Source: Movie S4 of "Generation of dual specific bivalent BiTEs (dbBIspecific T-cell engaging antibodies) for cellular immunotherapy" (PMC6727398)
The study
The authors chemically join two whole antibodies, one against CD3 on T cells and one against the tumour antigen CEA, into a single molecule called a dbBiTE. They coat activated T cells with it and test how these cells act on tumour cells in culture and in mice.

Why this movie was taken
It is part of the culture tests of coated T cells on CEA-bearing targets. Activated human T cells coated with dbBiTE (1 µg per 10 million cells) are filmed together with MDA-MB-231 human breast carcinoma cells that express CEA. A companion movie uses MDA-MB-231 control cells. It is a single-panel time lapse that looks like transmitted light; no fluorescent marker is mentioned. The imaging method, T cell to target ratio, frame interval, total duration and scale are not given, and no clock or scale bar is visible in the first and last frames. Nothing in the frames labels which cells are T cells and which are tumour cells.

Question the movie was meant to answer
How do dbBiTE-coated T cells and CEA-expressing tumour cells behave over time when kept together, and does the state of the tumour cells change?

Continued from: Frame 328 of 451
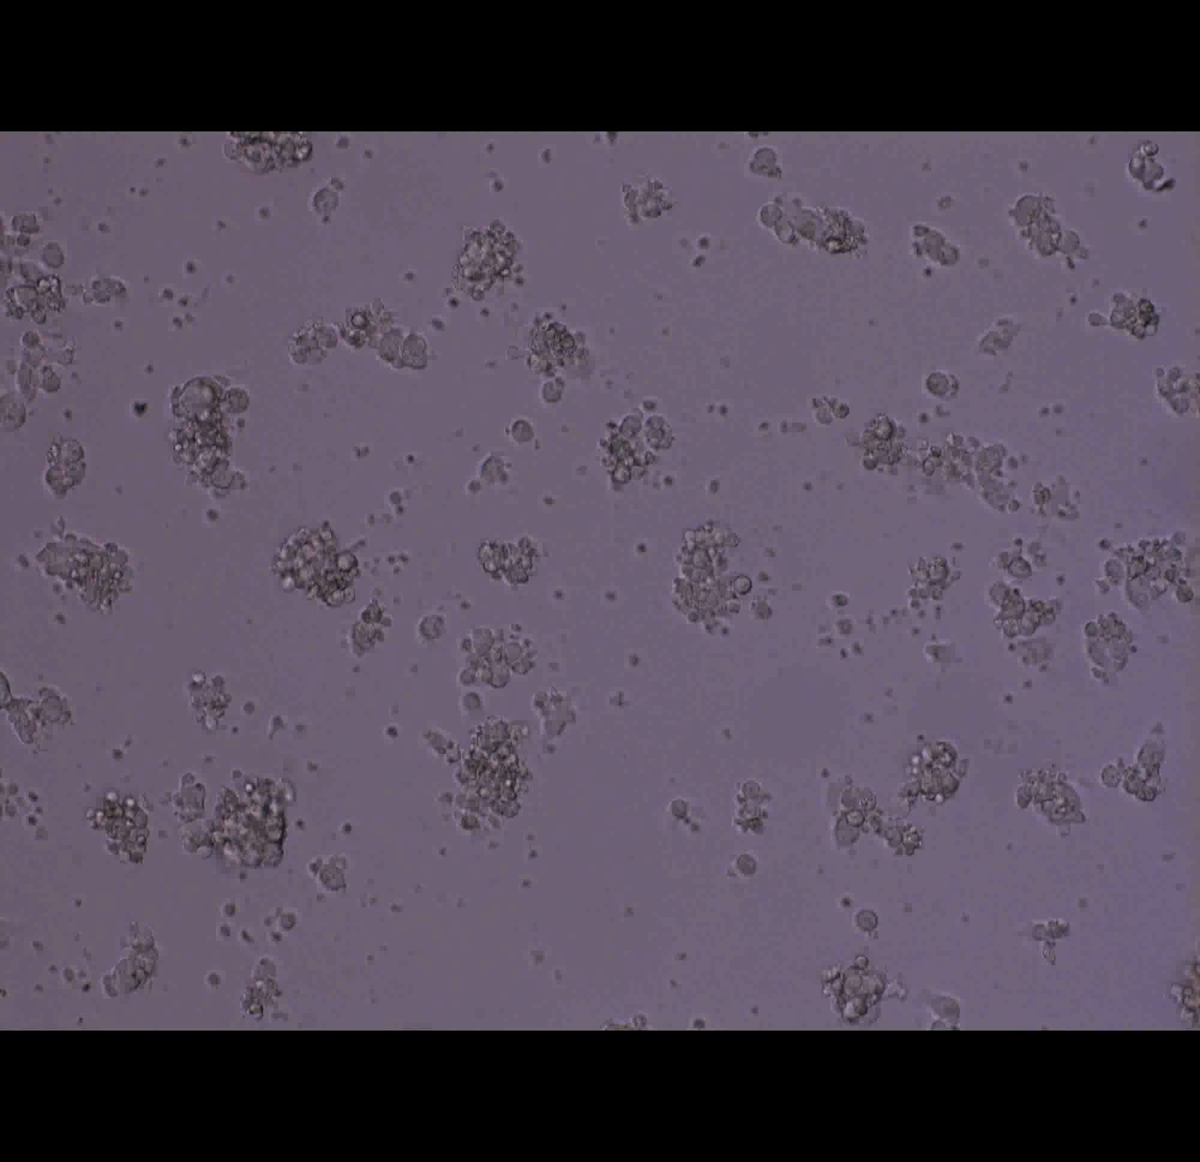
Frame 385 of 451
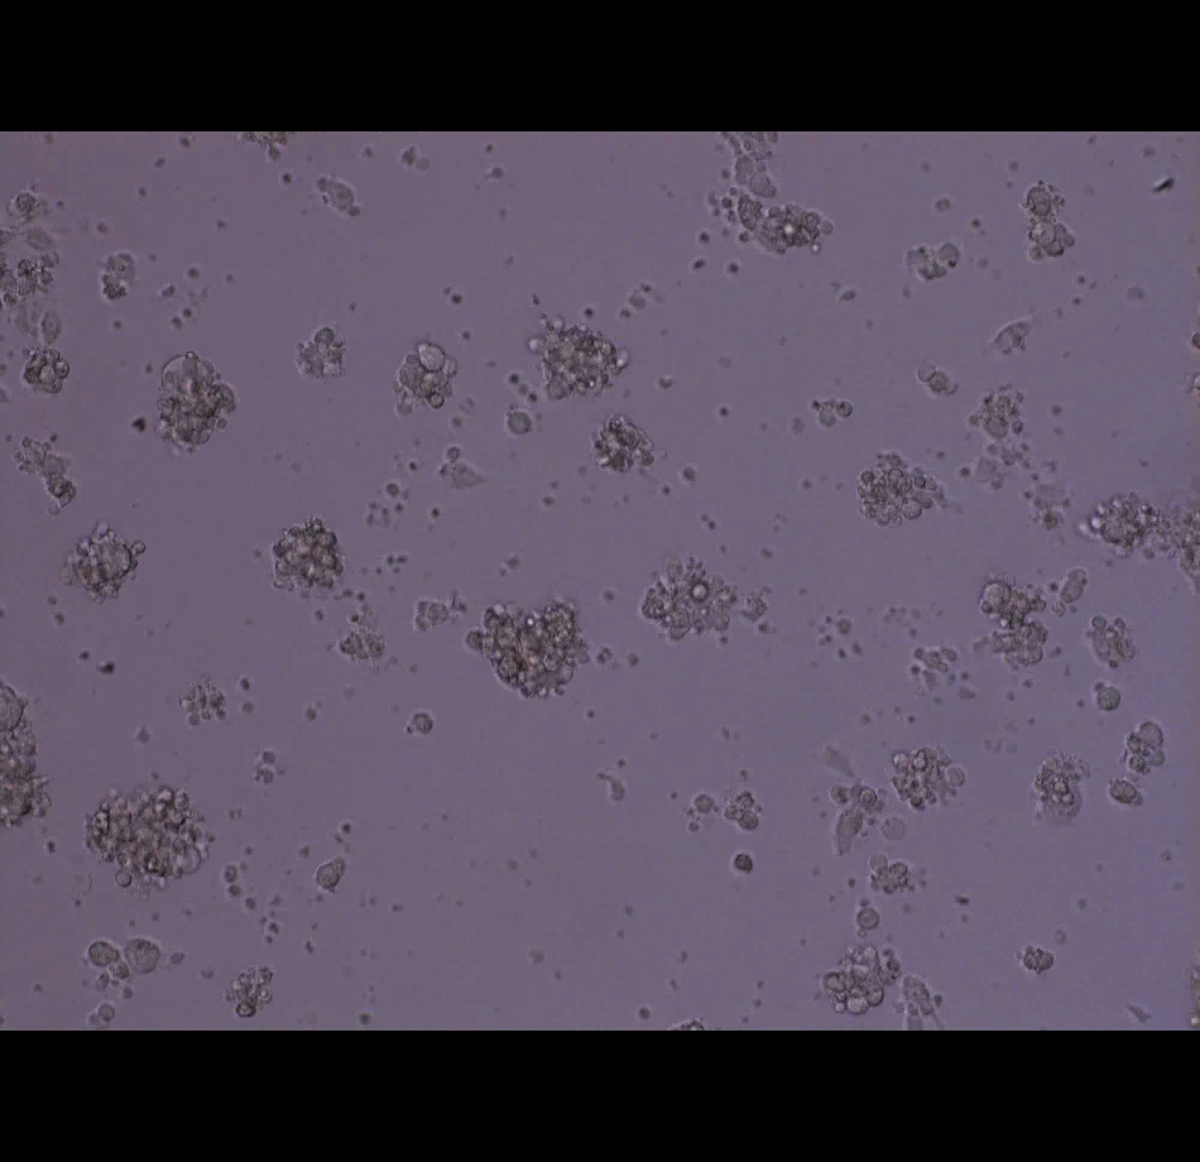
The mixed clumps have resumed merging into fewer, larger masses, so the separation at lower left that I took as a sign of weak contacts between clumps was only temporary. Those two clumps bridge early, fuse and then round up. The mid-field column swings up into the group above it, later takes in the small clump beyond, and contracts into a dense, heart-shaped body; two clumps above mid-field also join. Motile T cells probably bridge the gaps, after which cell–cell adhesion and contractility compact the mass. CEA–CD3 links may help, but T-cell or tumour-cell aggregation would look similar. Weak contacts still fail: the upper-left chain splits into two compact clusters.

A few cells, probably tumour cells, remain flat or tapered beside the lower-right clumps and at upper right, so some adhesion survives. The upper-left dome and the mid-field rimmed sphere persist without visible rupture, and a smooth bulge appears on one of the new clusters. Swelling injury remains possible; the firm result is aggregation, not lysis.

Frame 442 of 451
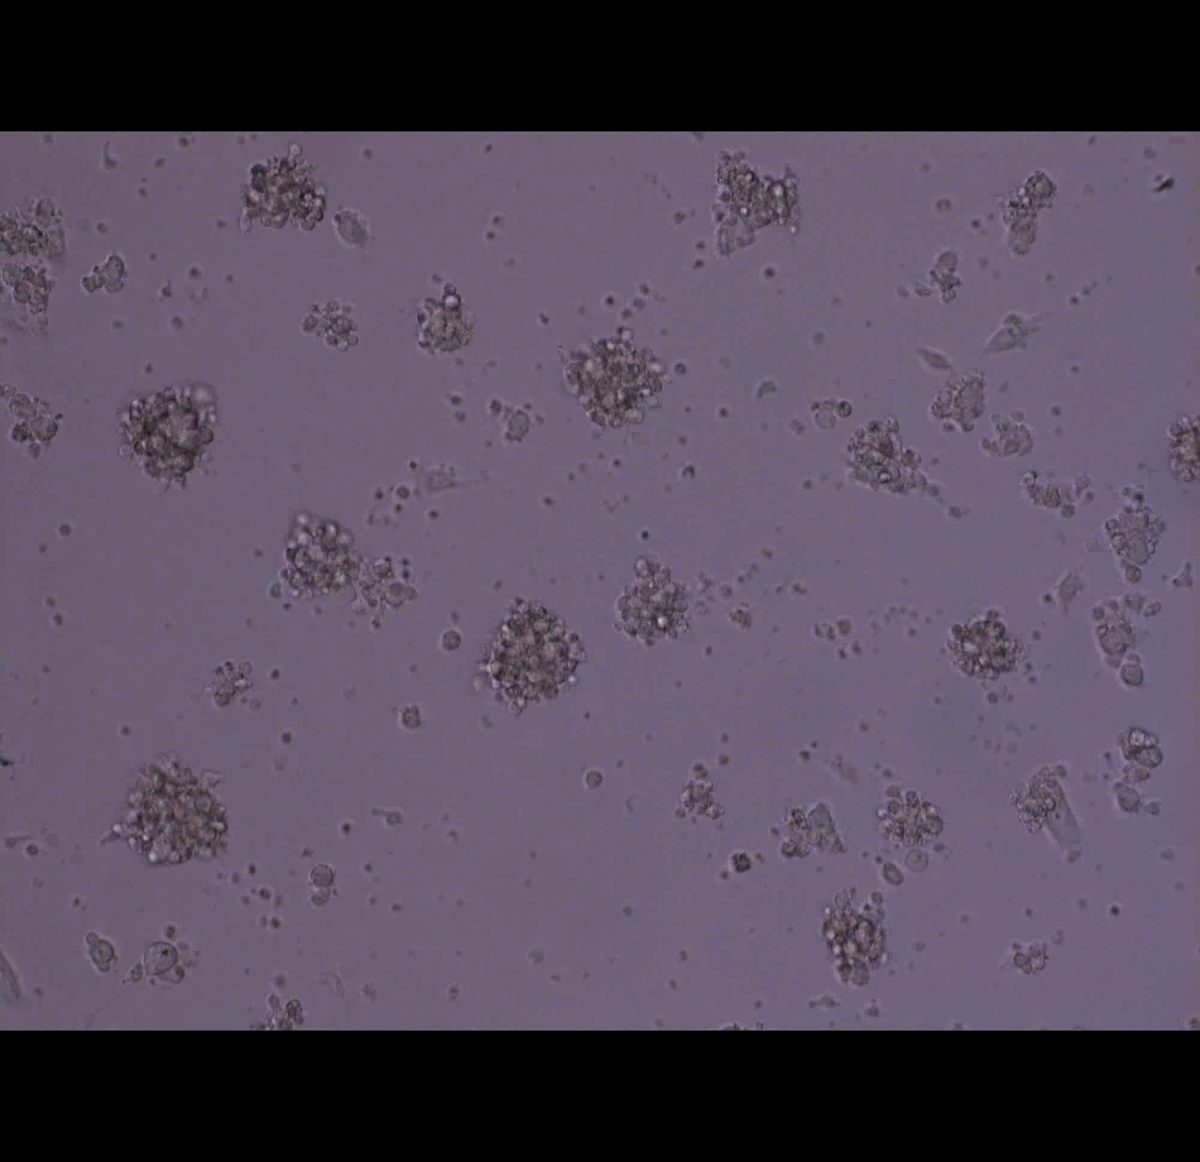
The mixed clumps are fusing and then rounding into compact, spheroid-like masses, as expected when motile cells bridge gaps and cell–cell adhesion and contractility then shrink the exposed surface. Two mergers come early: the upper-left clump takes in the one below it, and the clump above mid-field absorbs its small neighbour. Both then compact more slowly, and the heart-shaped mid-field body becomes nearly spherical. Weaker contacts still make and break: the left-of-centre clump joins, loses and rejoins a loose neighbouring group.

The upper-left balloon rides through that fusion at about the same size, then disappears as the mass rounds up. The smooth bulge on the nearby cluster comes and goes. The mid-field rimmed sphere, no larger than an ordinary rounded cell, stays bright for at least half the interval before it is hard to pick out. Swollen targets may have collapsed, but burial or rolling would look the same.

Meanwhile, an isolated cell left of centre stretches into a thin-tailed spindle, upper-right cells taper, and a lower-right clump extends a broad, flat cell. These probable tumour cells keep working adhesions and actin, so any killing is incomplete.

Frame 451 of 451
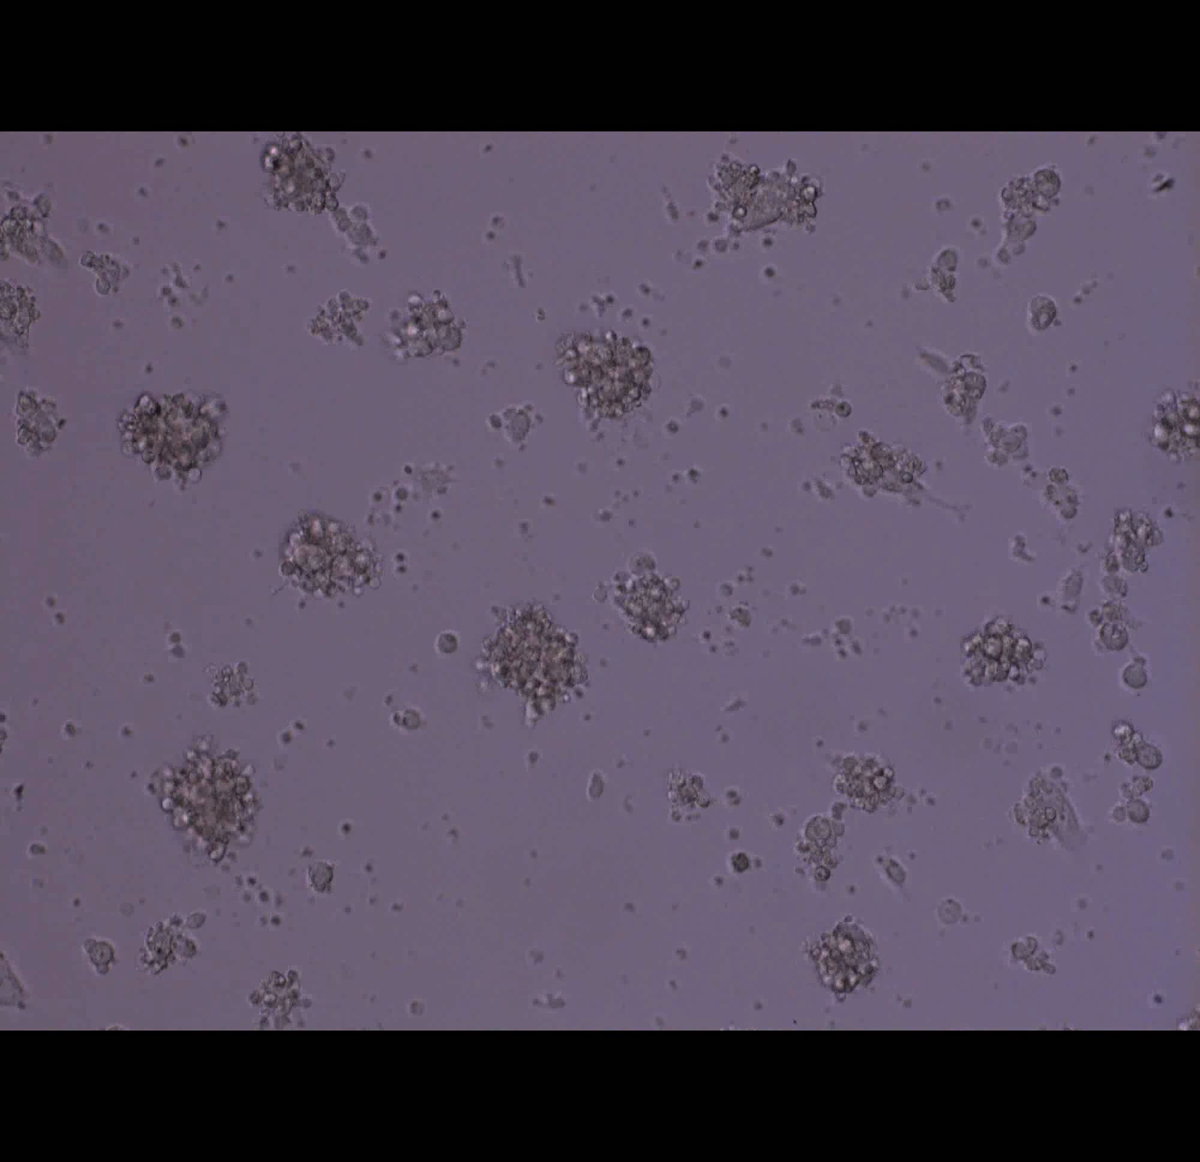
The mixed clumps are still taking in neighbours and compacting as filming ends. The left-of-centre clump finally absorbs the loose group it had repeatedly joined and lost: their junction broadens, then both round into one mass, probably as cell–cell adhesion and contractility outweigh the pull of crawling cells.

At lower left, a large, smooth cell with a few small cells at its edge breaks into knobs all round within about five frames and stays that way. Many knobs are finer than those small cells, so blebbing of an injured cell fits better than covering alone. One upper-right spindle is gone late, with a round cell nearby; the thin-tailed cell left of centre loses its tail; and the broad flat cell on the lower-right clump shrinks back. Granzyme-driven injury fits these, but so does ordinary retraction.

Adhesion persists elsewhere: a right-of-centre clump extends a long, thin process, and a broad pale cell shows in the top clump. In the companion movie, control MDA-MB-231 cells with coated T cells end spread across most of the field instead of clumped. The aggregation therefore probably depends on CEA, but killing still needs a death marker.

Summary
Coated T cells carry anti-CD3 arms bound to their receptor complex and anti-CEA arms free to grip tumour cells, so contact should both tether and trigger them. Cells are identified here only by size and shape. At frame 1, most cells are rounded and scattered singly or in loose chains. By frame 58, small cells, presumably T cells, crawl and change shape as mixed groups gather. Through about frame 328, clumps merge, exchange cells and sometimes separate. Some probable tumour cells spread, then round up: a mid-field lamella is lost by frame 127, and a tailed spindle swells a bright sphere, loses its tail and turns knobbly between about 162 and 184. One isolated cell divides near frame 199. Smooth balloons form on clumps; a very large one lasts from about 307 to 415, and none visibly ruptures. From 328 to 451, clumps fuse and round into compact, spheroid-like masses, probably through T-cell bridging, cell–cell adhesion and contractility. A few flat or tapered cells remain at the end. Brightness steps (such as 89, 157 and 328) are only changes in light. The real duration is unknown.

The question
The movie, with its companion, answers this partly. Here, cells gather into compact clumps, and the area they cover falls from about 34% of the field to 28% after an early rise, though piling accounts for some of that. With control MDA-MB-231 cells, coated T cells form no comparable compact masses: targets spread and cover rises from about 43% to 80%, probably through spreading and growth. Clumping and failure to spread therefore probably depend on CEA. The caveat is one movie each, with more spread cells and fewer isolated small cells in the control from the start. Changes suggesting target injury are the spindle's ballooning and collapse of shape (162–184) and rapid knobbling of a smooth cell (443–448). Spreading sometimes returns (253 and 315) and some persists at 451, so injury is uneven. Without cell labels or a death marker, killing is plausible but unproven.

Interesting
1. Clumps fuse, then round up (frames 385–451), as the control culture does not. Cohesion and contractility may set their shape, and compact masses might shield inner targets. The rounding is clear; its cause is not. Activated T cells can also aggregate through LFA-1 and ICAM-1 (PMC6143661). Label both cell types, image in three dimensions, and block LFA-1 or myosin II.

2. Large cells either balloon for a long time or turn knobbly within a few frames. These could be two kinds of death: gasdermin-driven swelling, since granzyme B can cleave gasdermin E (PMC8091792), and apoptotic blebbing. The balloons could also be vacuoles or one cell engulfed by another, and attached T cells could make the knobs. Confidence in any one is low. Add a membrane-impermeant DNA dye, a caspase reporter and a membrane label, and inhibit perforin.

3. Spreading is intermittent near clumps: flat cells retract and similar ones appear later (frames 253–315). Targets might recover from sublethal attack, low-CEA cells might be spared (killing scales with CEA level in colon tumour spheroids, PMC8771540), or different cells may spread in turn. Confidence is moderate for the pattern, low for recovery. Track labelled tumour cells with calcium, caspase and CEA reporters, alongside T-cell-free and uncoated T-cell controls.

